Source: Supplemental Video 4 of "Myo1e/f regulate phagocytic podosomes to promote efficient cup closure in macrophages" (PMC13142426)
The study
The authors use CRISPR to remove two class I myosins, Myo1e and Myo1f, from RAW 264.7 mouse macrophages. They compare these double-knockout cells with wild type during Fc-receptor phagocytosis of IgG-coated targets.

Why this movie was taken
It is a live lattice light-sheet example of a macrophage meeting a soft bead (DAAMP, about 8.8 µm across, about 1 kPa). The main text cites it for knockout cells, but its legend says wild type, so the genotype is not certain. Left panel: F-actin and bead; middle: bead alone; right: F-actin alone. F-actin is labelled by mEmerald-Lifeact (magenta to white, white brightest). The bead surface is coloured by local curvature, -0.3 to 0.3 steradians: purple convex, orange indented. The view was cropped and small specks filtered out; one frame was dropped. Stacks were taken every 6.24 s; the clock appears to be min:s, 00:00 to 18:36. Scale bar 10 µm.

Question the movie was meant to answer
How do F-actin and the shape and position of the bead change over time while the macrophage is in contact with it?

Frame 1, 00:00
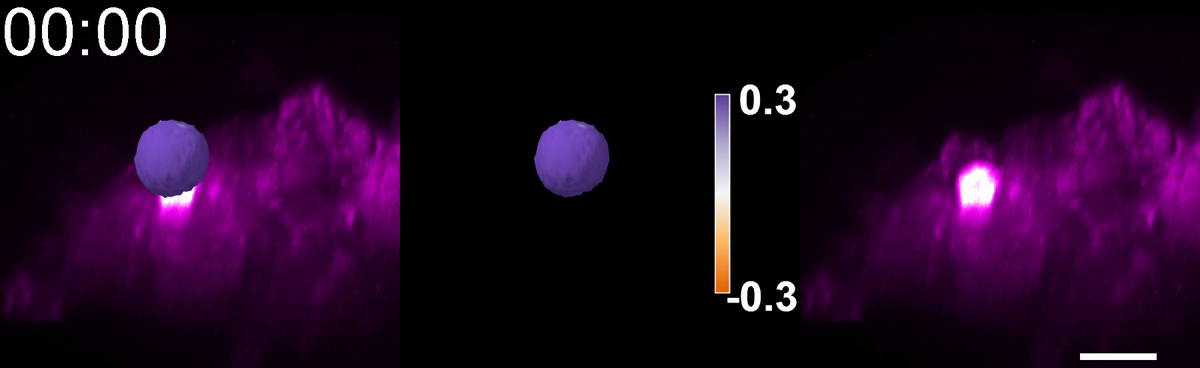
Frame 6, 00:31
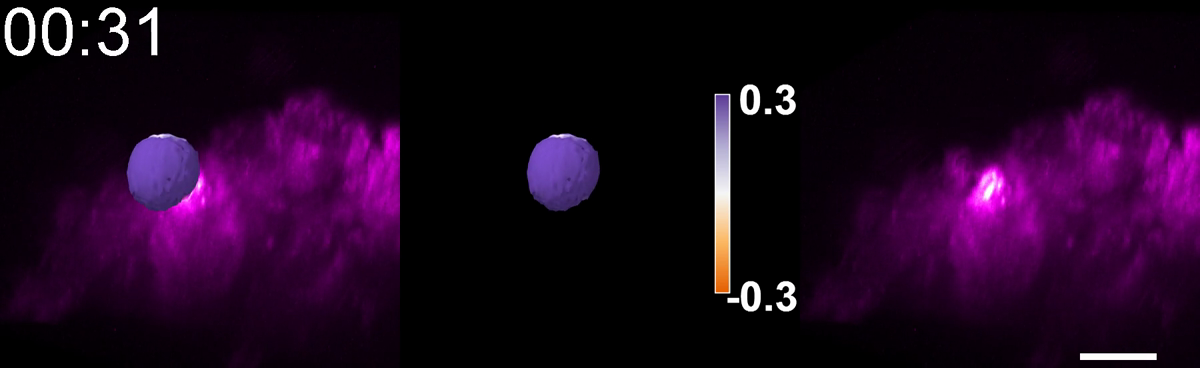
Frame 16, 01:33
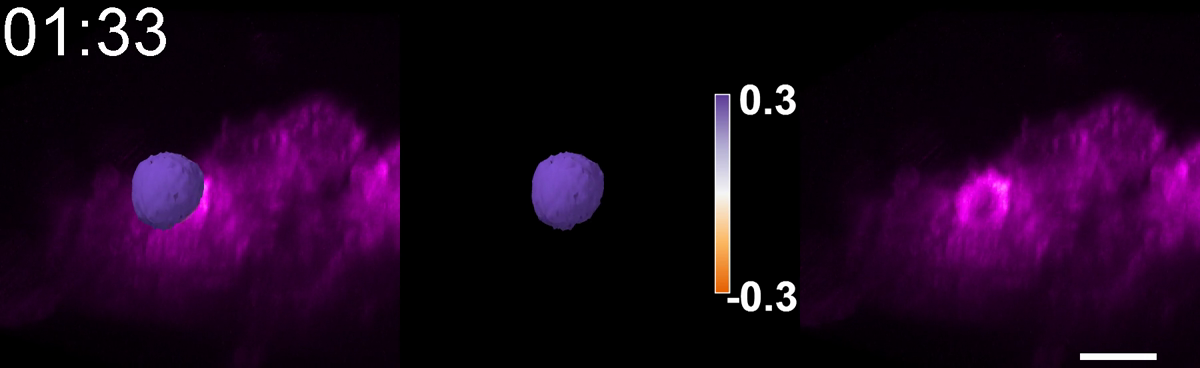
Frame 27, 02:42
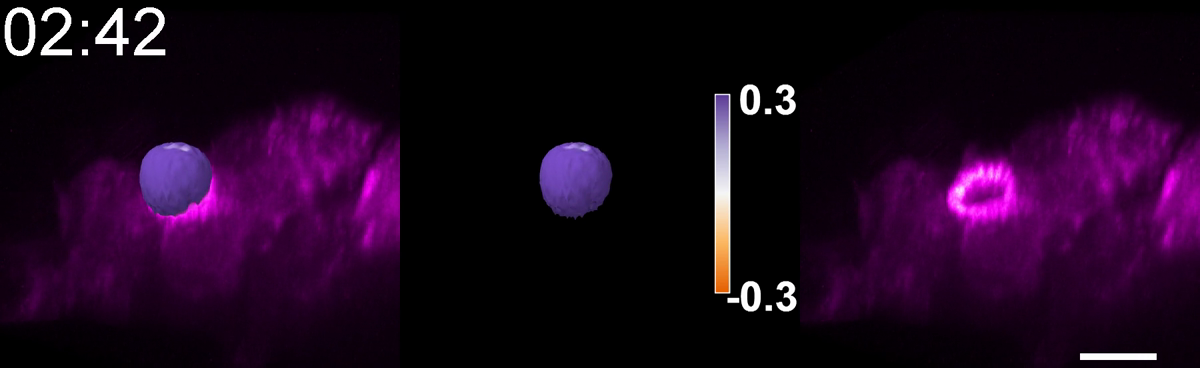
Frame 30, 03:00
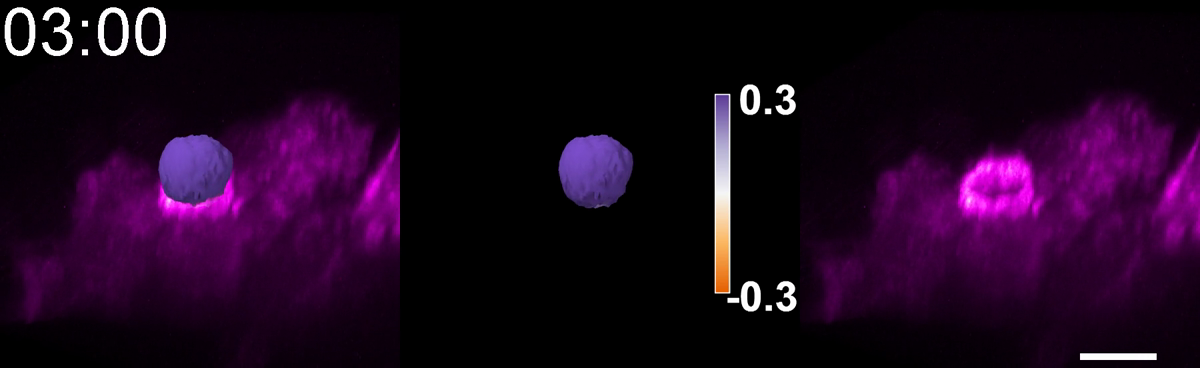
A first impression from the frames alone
The opening frame looks like the aftermath of an earlier, unrecorded expulsion rather than first contact. Seen: at 00:00 a nearly round bead sits on a small, intense actin knot. Within 31 s the knot shrinks to a streak and the bead moves toward the cell. The same sequence follows both recorded releases: round bead on a knot at 07:54 and 11:38, knot dispersed within about 25–30 s, bead drawn back. Inference: recording may have begun just after a failed squeeze. If so, the first recorded cup was not naive, which weakens the idea that the second attempt was faster only because the first primed the cell. A dense actin patch at early contact is the main alternative.

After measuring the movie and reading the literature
Movie opens mid-event; earlier failed squeeze unproven
When this one movie starts, the round bead already sits on the largest bright actin knot of the whole recording, and the knot fades as the bead is drawn in; this looks like what follows both later failed squeezes, but a dense patch from earlier ordinary contact would look much the same.

The tests that would settle this cannot be run. There are no stacks before 00:00, and 0 of 4 movies shows a bead landing.

The first reader saw a round bead on an intense actin knot that fades as the bead is drawn in, as after the two later failed squeezes. The description is right. The knot's bright area is largest in frame 1 (1189 px) and falls at once; at the two releases it is 933 and 779 px. All three knots are about 5 um wide and lie 26-31 px below the bead centre, and the bead then travels 3.8-4.4 um in about 50 s. Actin elsewhere in the cell is steady, so bleaching or scaling is not the cause.

What is seen in this one opening is that the knot was already built when filming began. How it was built is inferred. A failed squeeze fits 2 of 2 releases in the same cell, and within the movie a round bead over a large knot occurs only at the opening and just after release. Soft beads popping out of RAW macrophages and rounding up at once is established, at about 24% of encounters (PMC8585483). The source Methods read do not tie time zero to landing.

Several measurements go the other way. Movie 2, also a knockout, opens on its own largest bright patch under a round bead; that patch halves in 31 s with no recorded release and then narrows into a pinch. Patches after movie 2's releases fade slowly, halving in 69 and 62 s, so quick fading does not identify a release. Equal inward travel occurs in ordinary later uptake. The opening knot's tail to 10% is 81 s against 50 and 25 s, and it reopens as a small ring rather than a cap or spiky crown.

The authors' reading is the main rival. Fig S3 is this movie, labelled double knockout; its legend says an early rosette forms beneath the bead, then disassembles. Fixed knockout cups at 0-10% show a similar patch. In wild-type movie 3 a ring under a round bead falls apart without a recorded squeeze. Wild-type early contacts are otherwise fainter or punctate, but that may be genotype.

I leave the unrecorded squeeze at about 45%, barely ahead. The safe consequence is narrow: in this cell the first filmed cup should not be treated as a naive first attempt, because contact and heavy actin assembly preceded 00:00.

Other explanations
1. Early basal rosette, the authors' reading (Fig S3 legend: a rosette 'forms beneath the DAAMP' and 'subsequently disassembles'), about 40%. For: compact patch about 5 um wide by eye under an undeformed bead in dKO 0-10% fixed cups; movie 2's opening; WT movie 3, where a ring under a round bead turns patchy and disassembles by 02:48 with no squeeze recorded, before a new cup. Against: formation is not filmed. WT early contacts look different: movie 1 and Fig 3C start with faint actin, and Fig 4A-B shows separate basal puncta, but those are WT and this cell is labelled dKO in Fig S3. Fixed 0-10% cups may include receded cups.

2. A stalled or partial pinch that let go without expelling the bead, about 12%. Not distinguishable here.

3. Artefact (bleaching, scaling, drift), under 3%: controls are flat. Saturation limits any comparison of intensity.

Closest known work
PMC8585483 (Vorselen 2021; passages opened), the nearest: RAW cells squeeze 1.4 kPa DAAMPs to a dumbbell, then release them suddenly with immediate rounding ('popping', about 24%). Same system and kind of event. What is left as new is only the suggestion that this movie's first frame is such an aftermath, which is not proven.

PMC6425032 (Barger 2019; passages opened): Myo1e/f dKO macrophages make clumped, slow-turnover actin adhesions. Supports a dense contact patch without a pinch, though slow turnover fits poorly with a 19 s half-time.

PMC13142426 (source; opened): reports early rosettes and repeated attempts.

PMC12869388 (biting-to-engulfment model): search hit only, not opened.

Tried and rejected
Decay time as a fingerprint of release: rejected; the two main releases differ two-fold at 10%, and movie 2's patches halve in 69 and 62 s.
Round bead plus bright knot as a fingerprint: holds within the main movie, fails in movie 2's opening, where no release is recorded.
Inward bead travel as a fingerprint: rejected; it also starts at frames 125-129 during later uptake.
Bead roundness as evidence against a recent release: rejected; beads round up within one to three frames (73-75, 111-112).
Residual marks on the bead at frame 1: none beyond rendering roughness, by eye.
Integrated signal in a fixed window: uninformative because of saturation and redistribution; opening and release 1 stay within about 20% of peak, release 2 falls to about 0.6.
Absolute intensity between movies: not done, display scales unknown.

